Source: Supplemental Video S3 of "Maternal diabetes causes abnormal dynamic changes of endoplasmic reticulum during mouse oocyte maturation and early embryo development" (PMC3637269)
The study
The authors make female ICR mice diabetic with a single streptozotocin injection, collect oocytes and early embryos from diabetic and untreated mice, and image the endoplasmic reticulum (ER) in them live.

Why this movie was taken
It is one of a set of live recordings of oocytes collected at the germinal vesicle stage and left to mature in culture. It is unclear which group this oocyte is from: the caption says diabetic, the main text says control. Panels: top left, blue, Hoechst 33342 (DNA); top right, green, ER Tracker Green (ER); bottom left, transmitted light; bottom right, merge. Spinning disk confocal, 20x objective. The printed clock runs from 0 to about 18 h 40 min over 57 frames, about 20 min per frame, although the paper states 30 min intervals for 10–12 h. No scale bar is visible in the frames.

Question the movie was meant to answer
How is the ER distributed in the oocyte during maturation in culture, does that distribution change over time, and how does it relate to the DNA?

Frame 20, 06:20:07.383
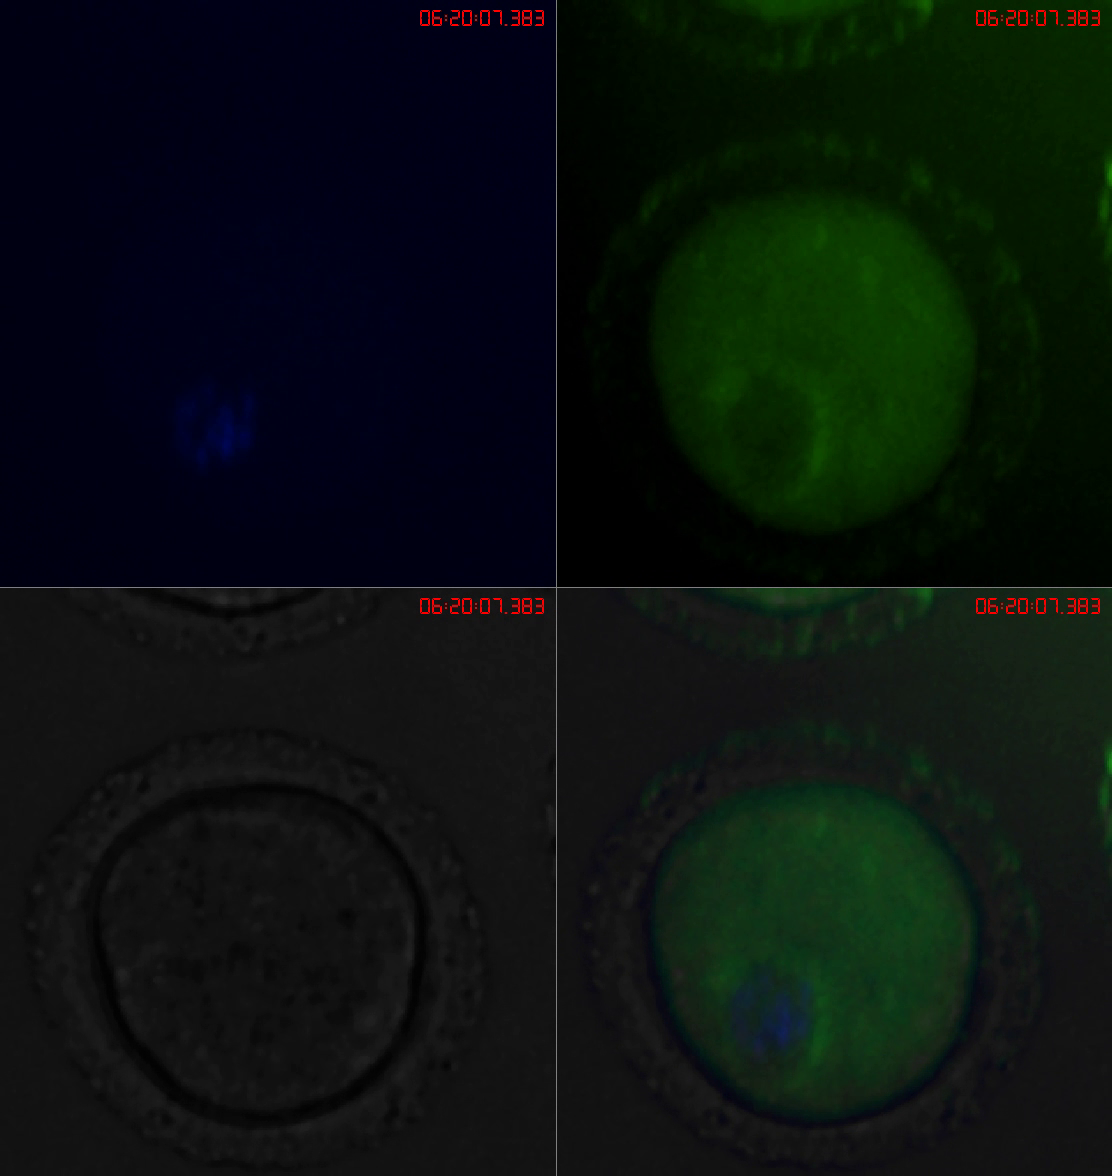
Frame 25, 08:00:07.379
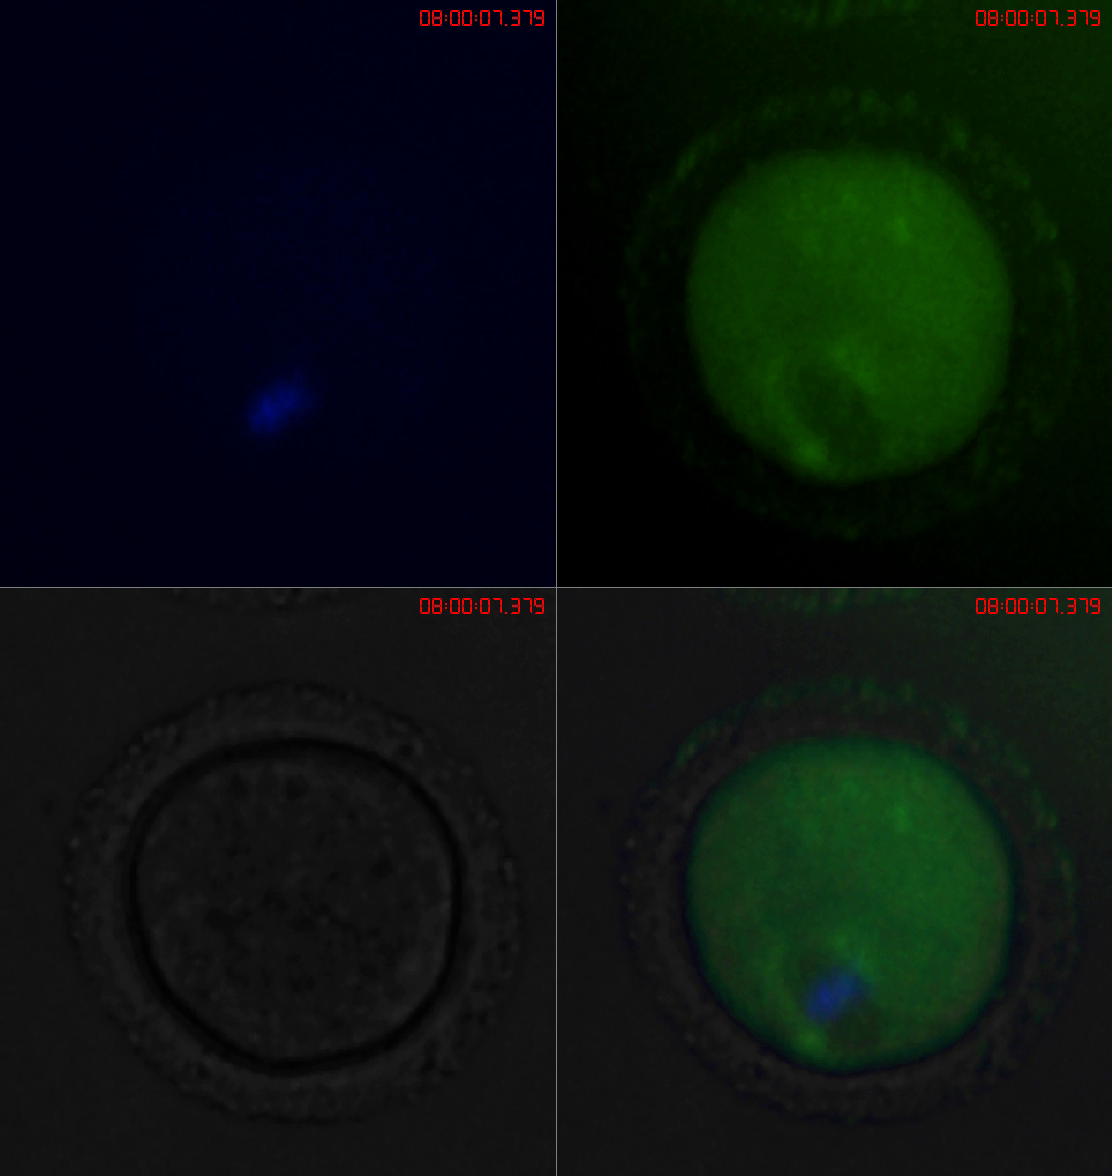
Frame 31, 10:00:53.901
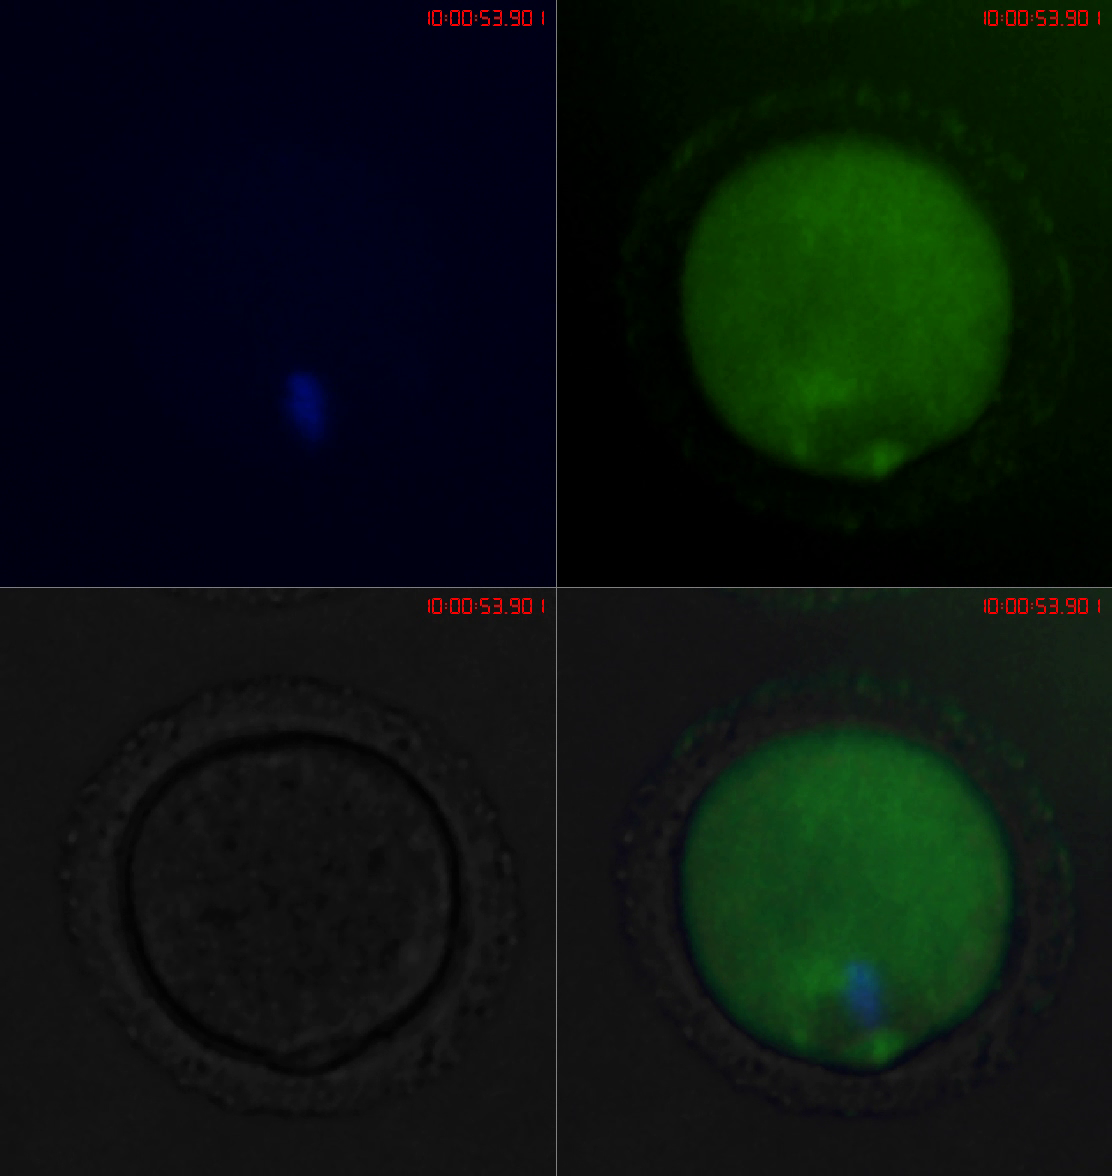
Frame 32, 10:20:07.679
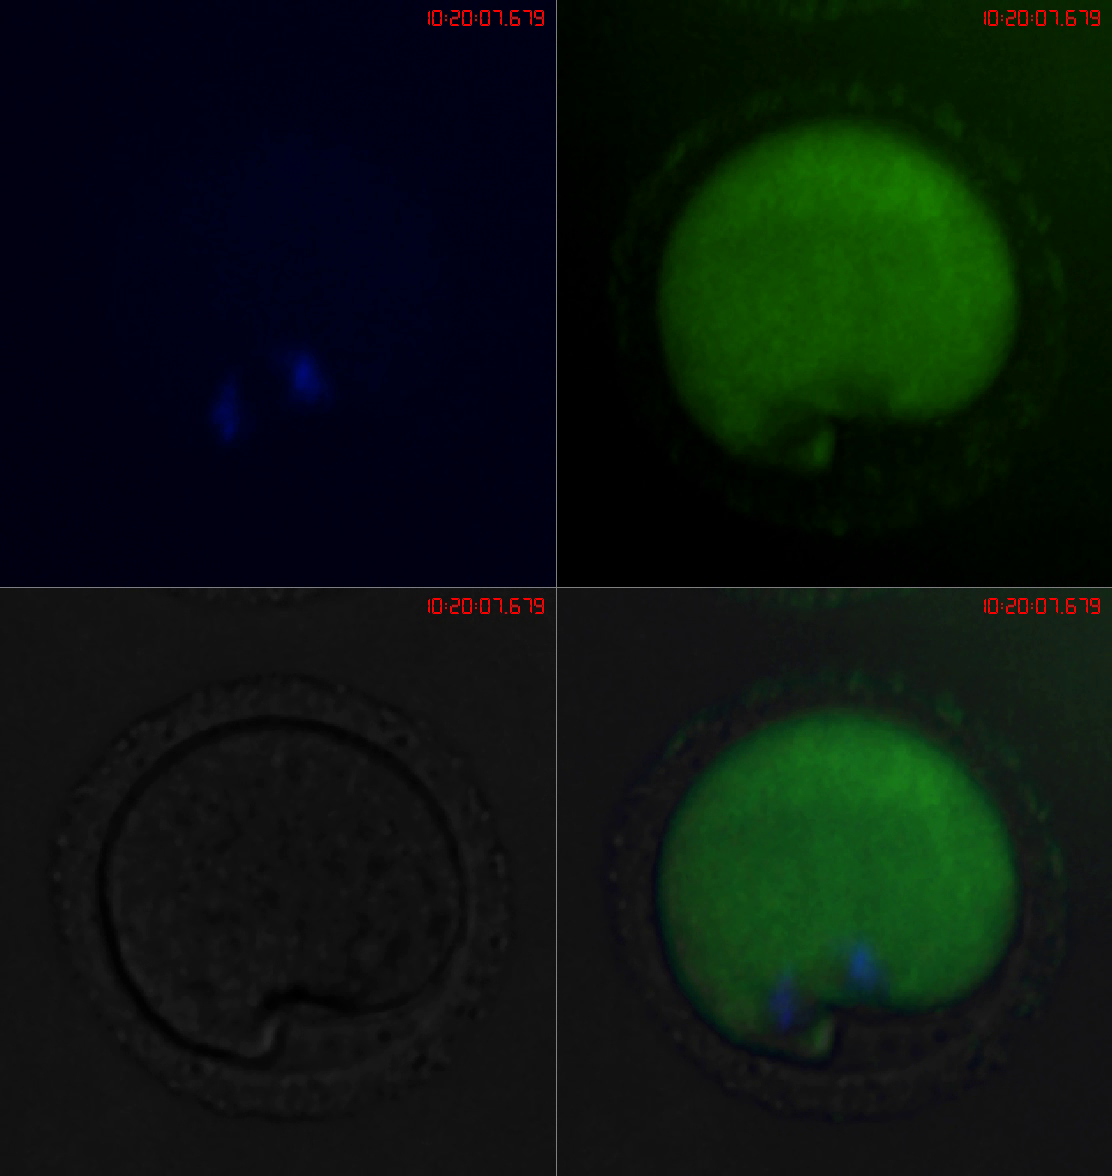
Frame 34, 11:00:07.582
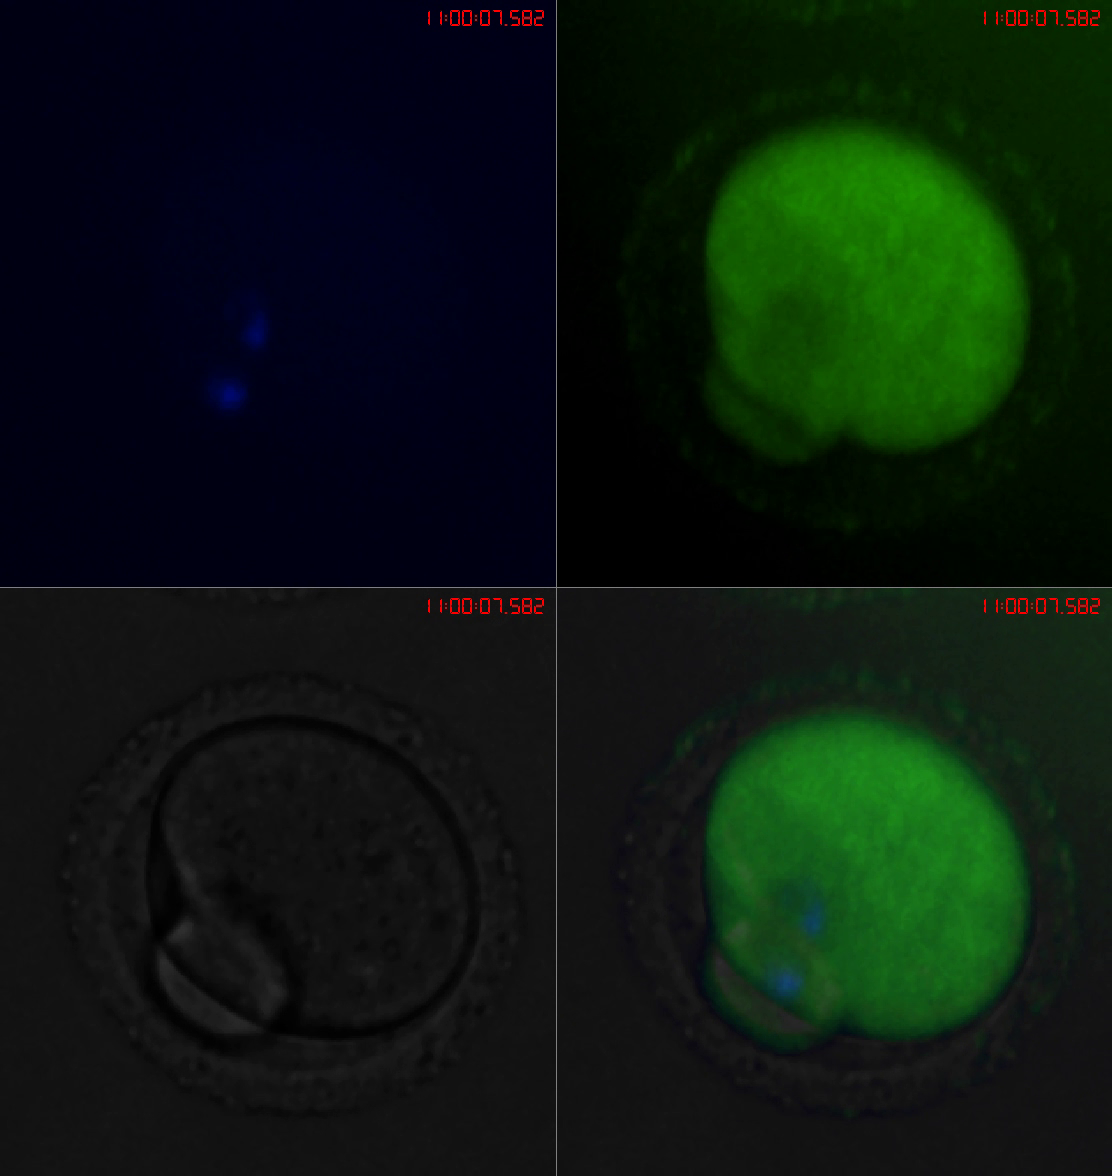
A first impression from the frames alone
The spindle turns parallel to the cortex before anaphase, and cleavage starts from one side and swings the DNA axis outward. Seen: the plate and the ER-poor oval turn together between frames 26 and 28, leaving the oval almost parallel to the cortex. Chromosomes then separate nearly along the cortex (frame 32), only the near side furrows, and the DNA axis becomes steep by frame 34. Known: parallel orientation with rotation during cleavage is the usual mouse meiosis II behaviour, whereas meiosis I spindles usually arrive pole-first. Inference: meiosis I may be able to use a meiosis II-like rotation as a rescue or alternative route. Tubulin is unlabelled, so spindle orientation is inferred from the plate and the ER-poor zone.

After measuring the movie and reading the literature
First meiotic spindle turns sideways before dividing
In the one mouse egg that could be followed through its first meiotic division, the spindle appears to reach the cell edge roughly end-on, turn until it lies along the edge, and then pinch off the polar body from one side; flat spindles with one-sided furrows were already reported in untreated mouse eggs in 2018.

What cannot be tested comes first. Tubulin is unlabelled, only one plane is shown every 20 minutes, and only one oocyte in the five movies divides in meiosis I. None of the four other movies opened can confirm or refute it. Everything below is 1 of 1.

A mouse egg keeps its cytoplasm by dividing at its edge. In meiosis I the spindle usually arrives end-on; in meiosis II it lies flat and rotates while dividing. The first reader saw a meiosis I spindle behaving like meiosis II.

The turn before division is in the pixels. The chromosome plate rotates 86° between 7:20 and 9:00. From frame 24 the ER-poor oval turns with it, though the two differ by up to 24°. Relative to the radius, the inferred spindle axis goes from 25° off to 82-86° off. Granules and zona turn 0-1° per step, and the method recovers imposed turns of 10, 20 and 40°, so the egg did not roll then. The first reader's frames 26-28 hold only 52° of it.

One measurement goes against the near end-on start: automatic oval angles in frames 22-23 read as already parallel. Their contour leaks along the egg edge and the oval looks upright by eye, so I discount them, but I have lowered my confidence.

Division starts from one side: in frame 32 only the membrane next to the midzone is notched. The two sets are already 54° off radial, so 'separating along the cortex' fits the frame before, not this one. The DNA axis turns 69° more, passes radial and ends 59° off on the other side. The body shifts here and granule correlation is lost, so roll and overlap may contribute.

The source prints the sequence in Figure 2A, labelled control, without comment on orientation in the passages I read. No link to diabetes can be drawn.

The nearest paper, PMC6168559, already reports untreated meiosis I oocytes with non-perpendicular cortical spindles, near-side furrows and sometimes a very small polar body, and mentions an earlier claim of parallel spindles rotating 90°. PMC3179692 and PMC8448345 give the meiosis II version. What is left is the turn to parallel before anaphase, in one oocyte. Cause and mechanism are untested. 'Rescue' is unsupported, since the spindle left a near end-on position. Whether the leading pole ends inside the egg is a guess that needs marked poles in 3D.

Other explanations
1. Viewing tilt, spindle perpendicular throughout: about 5%. Against: in frames 28-31 the plate lies along the radius with elongation 2.0-3.0 and the oval lies flat under the cortex. Partial tilt not excluded; needs 3D.
2. Spindle was parallel earlier and only the plate settled late: about 15%. For: oval angles 145° in frames 22-23 and a plate still congressing around frames 21-22. Against: oval looks upright by eye, contour leaks, and plate and oval turn together from frame 24.
3. Whole-oocyte roll or stage motion: about 2% before anaphase (0-1° per step, control works); may contribute to the swing after frame 31, about 35%, untested because correlation is lost.
4. Light or dye stress, or diabetes, as the cause of the turn: about 30%, compatible with the description. For: 57 Hoechst exposures; S2 and S3 share printed times, suggesting one run, and S2 arrests; group label contradictory. Against: division completes with a small polar body. No test possible.
5. Steep DNA axis in frames 35-36 is polar-body overlap in projection: about 40%.

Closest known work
Nearest: PMC6168559 (opened). SAME: live mouse meiosis I; untreated oocytes whose cortical spindle is non-perpendicular (10° or more) at anaphase furrow early and only on the near side (n = 11), and can make a very small polar body if protrusion occurs (Fig 8f legend); it also notes an earlier claim, its ref 16 (not opened), of a parallel MI spindle that rotates 90° after anaphase, and that opinions conflict. LEFT AS NEW: only the preceding turn from about 25° to 82-86° off radial before anaphase, in 1 oocyte; the passages I read score the angle at anaphase onset.
Others: PMC3179692 (opened) meiosis II unilateral furrow then rotation, same geometry, other division. PMC8448345 (opened) meiosis II rotation mechanism. PMC3690527 (opened) Cdc42 in MI and MII, no such turn in passages read. PMC9993042 (opened) states the usual MI pole-first and MII parallel difference. PMC7341875 (opened) analysed only MI spindles that kept their orientation, so turning ones would be left out.

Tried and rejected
Cell or zona rotation before anaphase: rejected, with positive control. Pure tilt: rejected by plate elongation and flat oval. Automatic oval angle in frames 21-23 (153, 145, 145°): not used because the contour leaks, but reported as evidence against. Cytoplasm rotation after frame 31: not measurable. 'Always turns the same way': withdrawn, wobble in frames 28-31. 'Rescue': not supported. Other movies as controls: no meiosis I division. Literature searches for a pre-anaphase turn in meiosis I: no match.

